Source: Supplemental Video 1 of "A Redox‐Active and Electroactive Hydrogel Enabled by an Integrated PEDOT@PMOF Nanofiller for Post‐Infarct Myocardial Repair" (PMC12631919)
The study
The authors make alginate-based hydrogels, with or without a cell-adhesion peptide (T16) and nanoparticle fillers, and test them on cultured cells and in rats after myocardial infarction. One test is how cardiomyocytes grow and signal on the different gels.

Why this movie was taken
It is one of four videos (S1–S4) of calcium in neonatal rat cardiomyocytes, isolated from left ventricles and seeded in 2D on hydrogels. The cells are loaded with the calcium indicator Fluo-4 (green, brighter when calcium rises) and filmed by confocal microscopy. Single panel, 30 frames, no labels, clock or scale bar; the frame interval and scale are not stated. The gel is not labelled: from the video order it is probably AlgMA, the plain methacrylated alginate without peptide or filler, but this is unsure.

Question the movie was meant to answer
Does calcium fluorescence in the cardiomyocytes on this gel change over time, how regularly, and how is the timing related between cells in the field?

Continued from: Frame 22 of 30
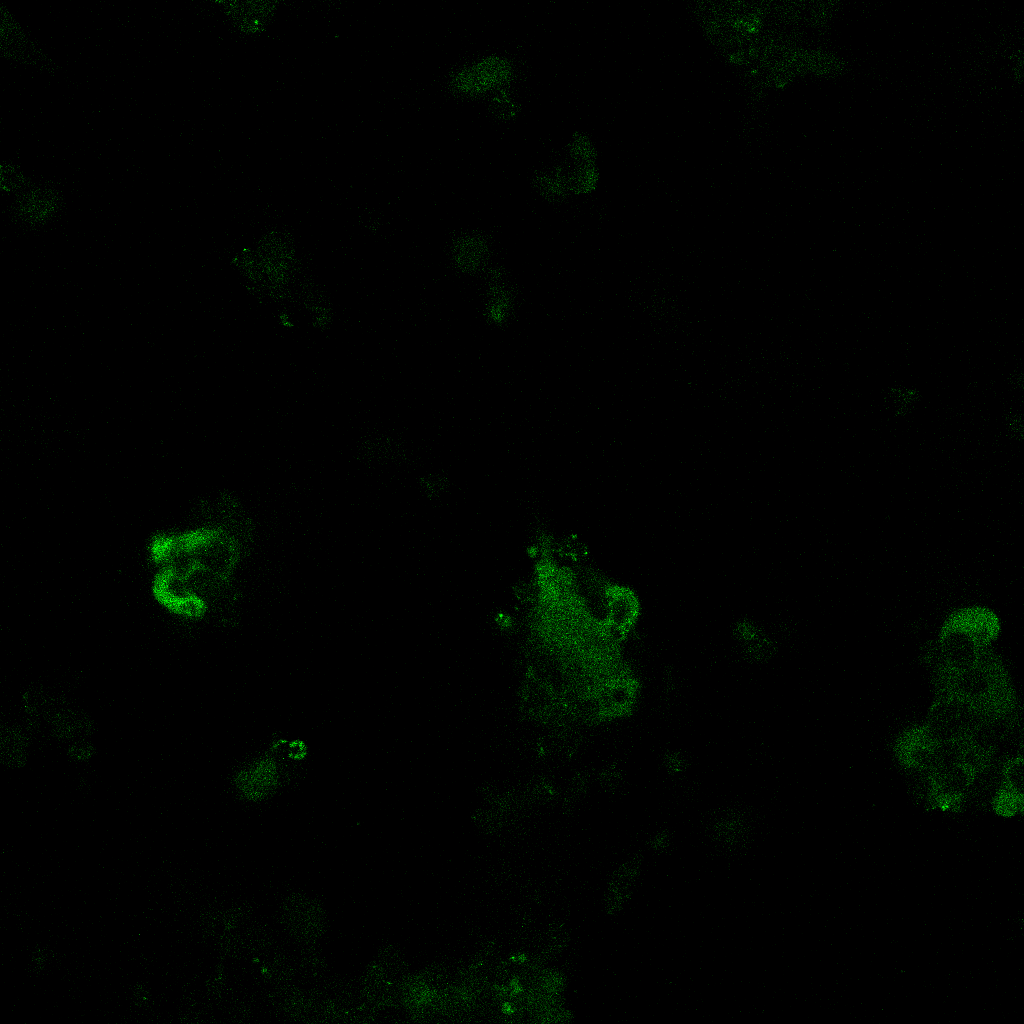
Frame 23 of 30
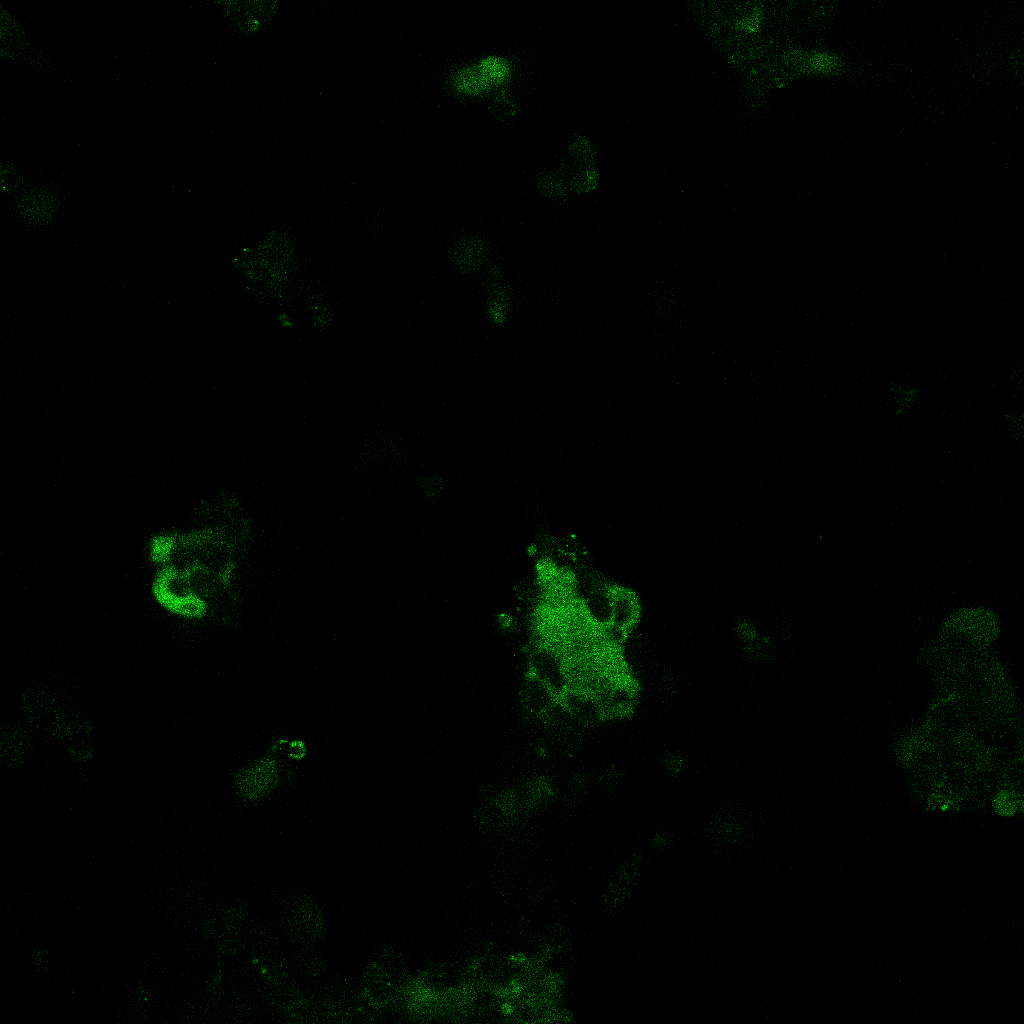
The central and left clumps fire again partway through this frame, before the right clump does. In the left clump a straight line along the scan separates a dim upper arc, still clearing the frame 22 beat, from brightened cells just below it, the crescent included. The central clump is bright at almost the same scan line, so the two clumps fire within a few hundredths of a frame of each other. Granules on the central clump's margin above that line sit at rest while those below are pulled inward, which confirms that contraction began during the scan. The central clump's continued rise is therefore a second beat and not one prolonged transient.

The right clump is clearing calcium in all its lobes and has not fired by the time its last lines are scanned, at least a fifth of a frame later. It also lagged on the second beat of the last run, in frame 16, so conduction to it may slow when beats follow closely.

The compact top cell and the upper-right cluster brighten together, probably with the frame 22 beat that began after they were scanned. The bottom cluster and the dim group above it gain, sharing the new beat.

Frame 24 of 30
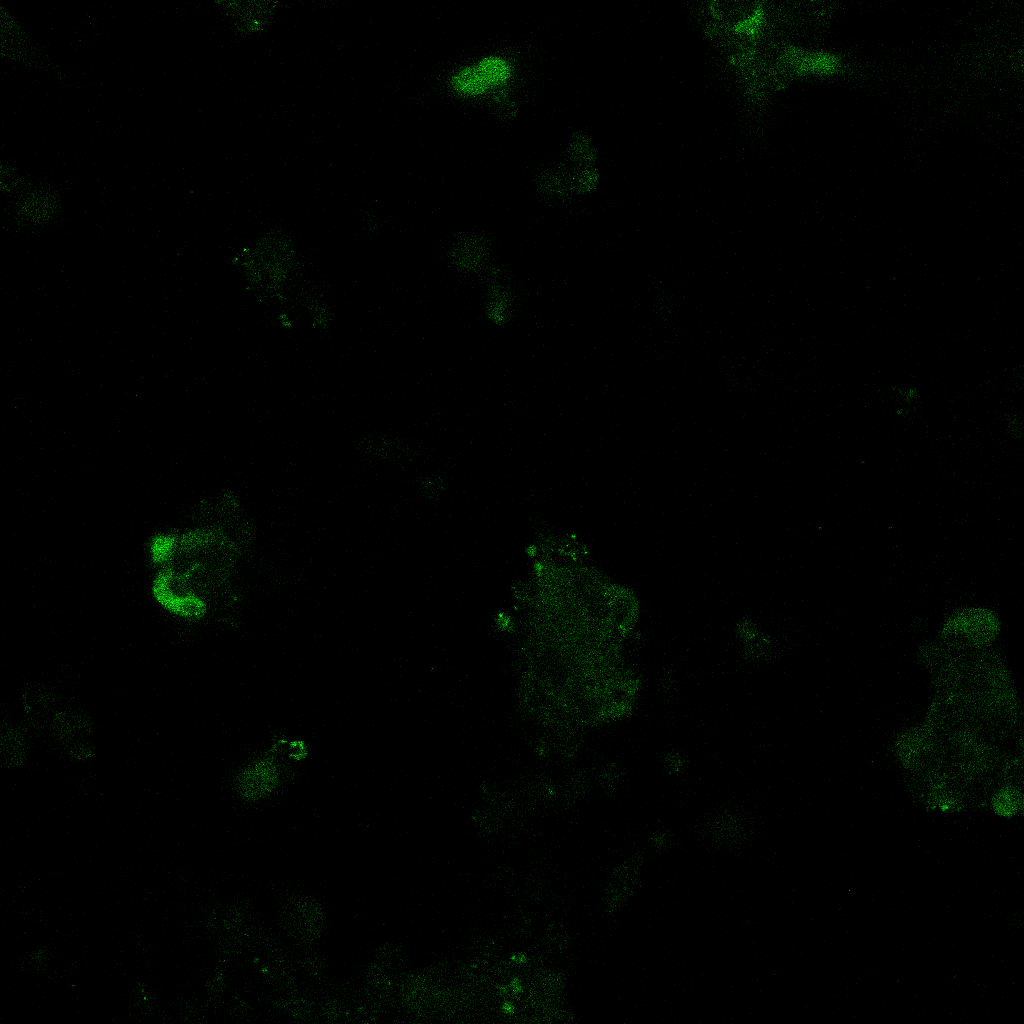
The central clump ends its second transient of this run in one step. Its cytosolic calcium falls across nearly the whole body, as expected when coupled cells repolarise together and SERCA and the sodium-calcium exchanger clear calcium. Two high samples then a collapse repeats frames 2 to 4, which probably also held two close beats. The right clump's upper lobe and the left clump's upper arc gain slightly, consistent with both having fired after they were scanned in frame 23 and being well into decay now. The central notch and dark rounds merge with the dimming cytosol.

The bottom cluster also clears, and the dim group just below the central clump fades with it, so both probably share that clump's beat.

The upper-right cluster instead brightens clearly, in its side lobe and in strands above it, and the compact top cell gains further. They fire, or are seen to fire, after the others because the frame 23 beat began once their lines had been drawn. The two follow each other so closely in every beat that they are probably driven together across the gel between them.

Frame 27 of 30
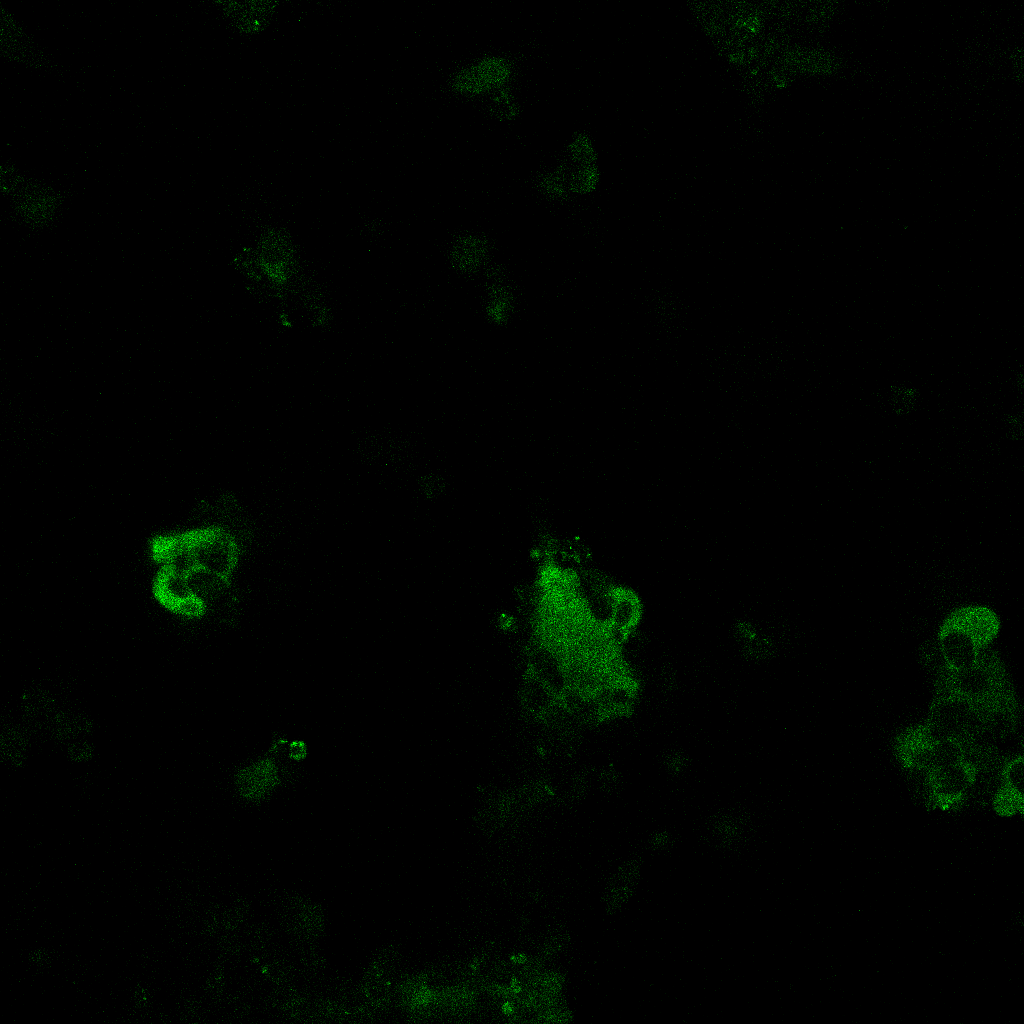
The left, central and right clumps rest for two frames, then fire together again. By frame 26 the central and right clumps are dim and even, and cytosolic calcium then jumps in all three within one interval, strongly in the central body, the left upper arc and the right clump's upper and left lobes. Granules on the central clump's margin are pulled inward as far as in any beat so far, so the cells still contract strongly. The bottom cluster and the dim group above it brighten modestly with them, as expected if they are scanned later in the transient. A repeated shared start across bare gel favours some linkage over chance, though its route remains unseen.

This beat follows the one in frame 23 by about four frames, a rest similar to those before frames 8, 15 and 22, so a new run is probably starting. The right clump again shows no lag on the first beat after a rest.

The upper-right cluster and compact top cell dim together and are scanned before this beat begins. The strip above the left clump brightens slightly. Dark rounds and the central notch stand out again as the cytosol brightens.

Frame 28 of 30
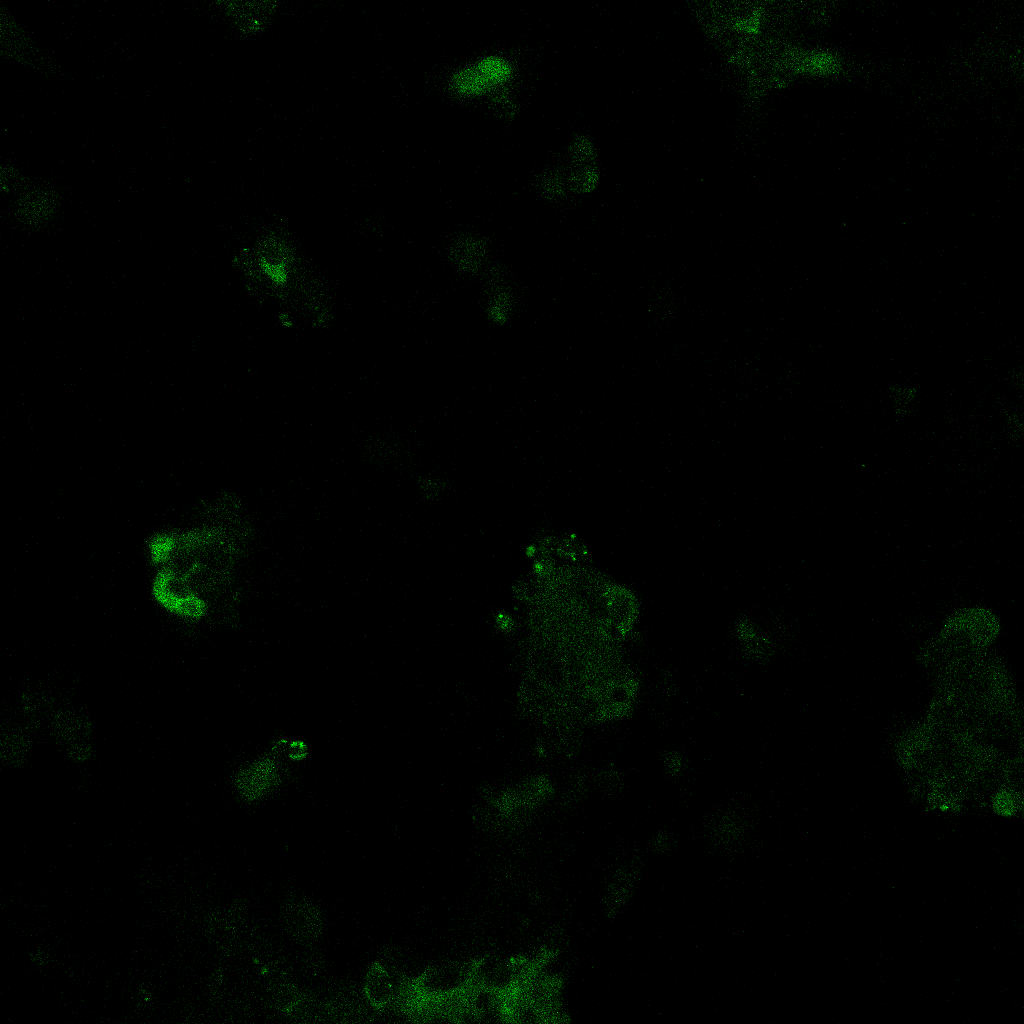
The central and right clumps and the left clump end their shared transient together, and the next beat starts low in the field before this scan is complete. Cytosolic Fluo-4 falls across all three within one interval, the left crescent included, as SERCA and the sodium-calcium exchanger clear calcium. Dark rounds and the central notch blend in again as the cytosol dims.

The dim group below the central clump brightens along a straight scan line and the bottom cluster then reaches a strong peak, as in frames 9 and 17. This is a new beat, a little over one frame after the last. The clumps above had already been scanned, so their dimness here does not show that they missed it. The dim group also brightened with the central clump in frames 3 and 23, so it probably belongs to the same beating system.

The upper-right cluster and compact top cell also brighten. They are scanned first and most likely show the frame 27 beat. Their steady gain at each central fall is what scan order would produce, so it is not evidence for a long delay or a separate pacemaker.

The strip above the left clump flares to its brightest in the movie so far, having begun to rise in frame 27.

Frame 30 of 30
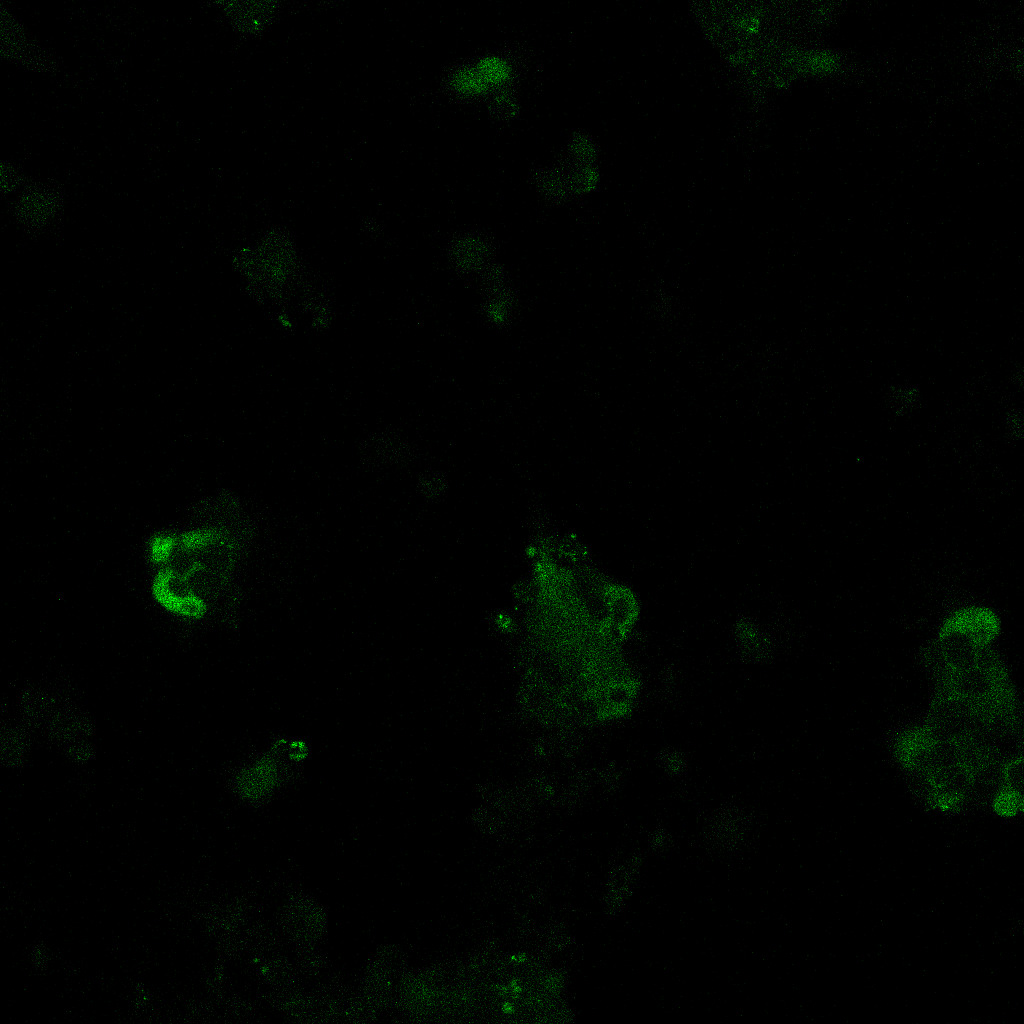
The beat begun in the bottom cluster in frame 28 shows in the other groups in frame 29, and another follows in frame 30. In frame 29 the upper-right cluster brightens from partway down its lobe, about 0.3 of a frame after the dim group fired, as in frames 10 and 18, and the compact top cell gains with it. Cytosolic Fluo-4 is weakly raised in the right clump's upper and left lobes and parts of the central clump, as expected late in a transient. By frame 30 it rises again there and along the left upper arc, which makes a third beat in this run. Dark rounds and the central notch stand out too.

The bottom cluster and the dim group above it drop together in frame 29, supporting their link, and gain little in frame 30, where they are scanned last. The upper-right cluster and compact top cell, scanned before this beat, dim, and the strip fades.

The cells therefore signal repeatedly in short runs of two or three beats separated by rests. All the large groups appear to follow these beats with small delays, and only the strip keeps clearly different timing. The frame interval is unknown, so no true rate follows.

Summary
In cultured cardiomyocytes, depolarisation normally opens L-type channels and triggers sarcoplasmic reticulum release; SERCA and the sodium-calcium exchanger then clear the calcium. Repeated Fluo-4 rises and falls fit this cycle, though the movie does not identify the channels or pumps. The cells lie in clumps separated mostly by bare gel. Each frame is drawn line by line and slowly compared with a beat: several onsets are cut along a straight scan line (left clump in frame 23, right clump in 16, dim group in 9, 17 and 28, upper-right cluster in 10, 18 and 29). Read in scan order, the left, central, right, bottom and upper-right groups and the compact top cell appear to share one series of about thirteen beats after frame 1. These begin near frames 2, 3.5, 8.4, 9.8, 11.3, 14.9, 16.5, 17.8, 22, 23.5, 27.4, 28.8 and 30. The bottom cluster's strong peaks in 9, 14, 17 and 28 are beats caught at their start, and the weak rises elsewhere in 10, 15, 18 and 29 are the same beats decaying. The left crescent cycles too, on a high baseline. The strip above the left clump fires on its own. Activity persists to the last frame without obvious decline.

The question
The movie answers much of it. Calcium clearly changes: the central clump's body rises about fivefold above rest in frames 3 and 23. The rhythm is grouped: runs of two or three beats about 1.3 to 1.7 frames apart, with rests of about 3.5 to 5 frames. The rests are probably real, because transients take about a frame to decay and a hidden beat would leave a raised signal. Timing is shared with short delays: the left and central clumps fire almost together in frame 23, while the right clump lags by at least a fifth of a frame in 16 and 23. The upper-right cluster lags the dim group by about 0.3 of a frame in three beats, less in the frame 14 to 15 beat. True rate, conduction speed and gel effect cannot be judged, since frame interval, scale and any dead time between frames are unknown.

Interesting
1. Clumps separated by bare gel beat together. I am fairly sure of the shared beats and unsure of the route. Faint out-of-focus signal lies between the central and bottom groups, so unseen cells could bridge them. Fibroblasts can relay beats between cardiomyocytes (PMC3123623), and heart-cell spheroids without contact have synchronised through a shared movable surface (PMC8313529). Fast full-field imaging with gap-junction block, and separately with blebbistatin, which blocks contraction, would test these.

2. Delay may depend on recent firing: the right clump fires with the others on the first beat after a rest and lags on some closely following beats. Slower conduction in partly recovered cells is a guess. Pacing one clump at different intervals would test it.

3. The central clump contracts with its transients: granules on its margin are pulled inward at strong beats and return at rest. Dark rounds stand out mainly because the cytosol around them brightens, since their own signal does not fall. They could be nuclei or cells that do not respond; nuclear and membrane labels with fast z-stacks would decide.

